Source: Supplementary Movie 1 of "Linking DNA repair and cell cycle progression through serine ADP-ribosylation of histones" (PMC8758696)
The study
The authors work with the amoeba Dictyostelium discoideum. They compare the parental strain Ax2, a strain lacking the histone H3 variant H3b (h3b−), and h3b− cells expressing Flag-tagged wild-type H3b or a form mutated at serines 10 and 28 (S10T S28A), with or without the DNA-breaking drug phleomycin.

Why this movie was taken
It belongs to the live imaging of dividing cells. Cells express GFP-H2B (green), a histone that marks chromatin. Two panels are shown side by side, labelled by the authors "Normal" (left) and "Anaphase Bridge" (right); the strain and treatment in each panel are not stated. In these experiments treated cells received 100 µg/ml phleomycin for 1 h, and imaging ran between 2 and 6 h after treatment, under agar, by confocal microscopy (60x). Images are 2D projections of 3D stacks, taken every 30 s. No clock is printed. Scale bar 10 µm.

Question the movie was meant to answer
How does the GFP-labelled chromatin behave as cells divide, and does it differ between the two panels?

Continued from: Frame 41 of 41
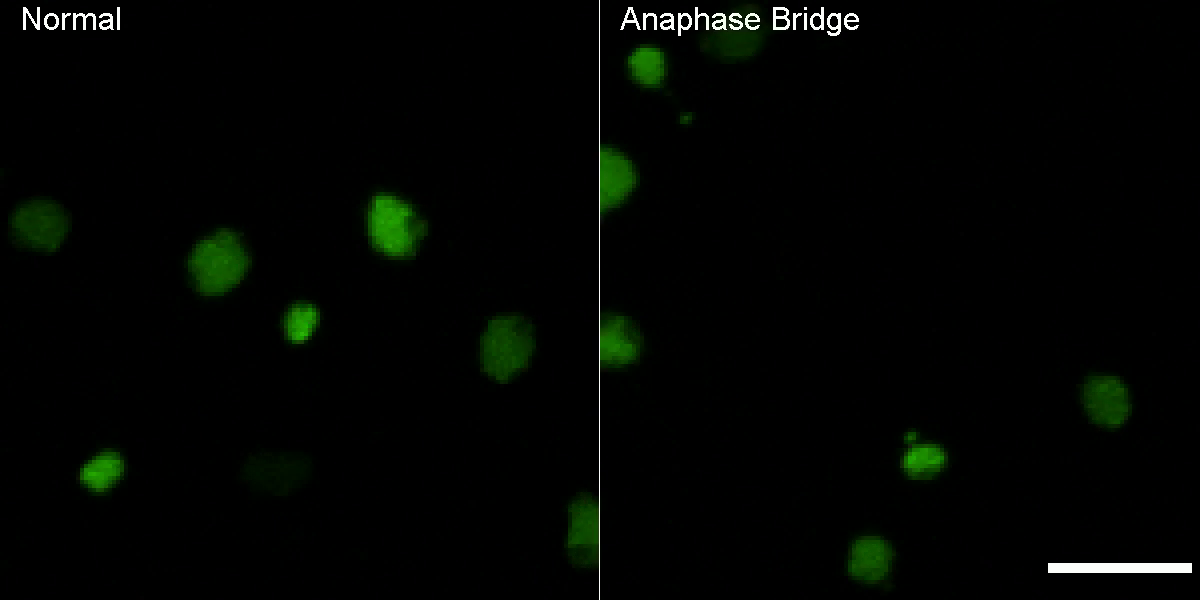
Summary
Dictyostelium cells condense their chromosomes, gather them on a spindle (not labelled here) and pull the sisters apart as the cells resume crawling. GFP-H2B reports only the chromatin. Counting the first frame as zero, most nuclei stay in interphase, deforming reversibly as their cells move. The bridge-panel chromosomes condense by about 5.5 min and the "Normal" ones by about 7 min, each within a dim rim marking a nuclear compartment. In other work the envelope persists through mitosis but is permeable (PMC8834467). In both cells this compartment contracts (about 9.5-10.5 min) before anaphase. No clear metaphase plate is resolved in either.

The bridge cell enters anaphase at about 12 min with chromatin strung between its sisters. At about 16 min the bright central bead rejoins one sister, leaving only about 5% of the GFP-H2B signal in two small beads. The remaining link probably snaps at about 19.5 min, when one bead recoils toward its nucleus. The "Normal" cell enters anaphase at about 14.5 min and its trailing chromatin clears within a minute. By 20 min the sisters are about 33 µm ("Anaphase Bridge") and 17 µm ("Normal") apart. The "Normal" chromatin broadens and its peak dims, probably starting to decondense.

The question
Chromatin behaves alike in both panels through condensation, clustering and nuclear contraction, then differs at separation. The "Normal" sisters trail a brief tail (frames 30-31) and part as two compact, unlinked bodies (frames 32-41). The "Anaphase Bridge" sisters stay joined by stretched chromatin (frames 25-32), most of which returns to one sister (frame 33), leaving faint threads and beads (frames 33-39). The link probably fails by frame 40, leaving a bead beside each nucleus at frame 41.

The movie answers the descriptive question clearly for these two cells. It answers only partly in general: each panel shows one completed division, and the unstated strain and treatment prevent linking the bridge to H3b, its phosphorylation or phleomycin.

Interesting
1. The bridged cell shows no obvious delay before anaphase: about 6.5-7 min after visible condensation, against about 7-7.5 min in "Normal". The checkpoint may not sense such links. Low confidence from one pair; time many divisions, with a spindle marker and known treatment.

2. The bridge's final break may come from daughters pulling as they crawl. The sisters separate far beyond the 12-14 µm reported for wild-type spindles (PMC3776220), and one bead jumps some 12 µm in 30 s (frames 39-40), suggesting released tension. No chromatin is detectable between the beads for the preceding 1-1.5 min, so the anchor is unknown. Moderate confidence in tension, low in its source. Label membranes and microtubules, then restrict crawling or cut bridges with a laser.

3. The beads remain outside both nuclei at the end, each with roughly 2-4% of the signal, less than an average single chromosome's share. In the study's companion movie a small chromatin body stays beside a nucleus for 10 min, so such bodies can persist; whether these beads do is unknown. Follow daughters longer with nuclear-envelope and centromere markers, and test for missing sequences.

4. A neighbouring bridge-panel nucleus forms branched clumps (frames 32-37), then becomes more even without dividing (frames 38-40). It may have backed out of early mitosis, or turned. Low confidence; follow such cells with a mitotic marker.

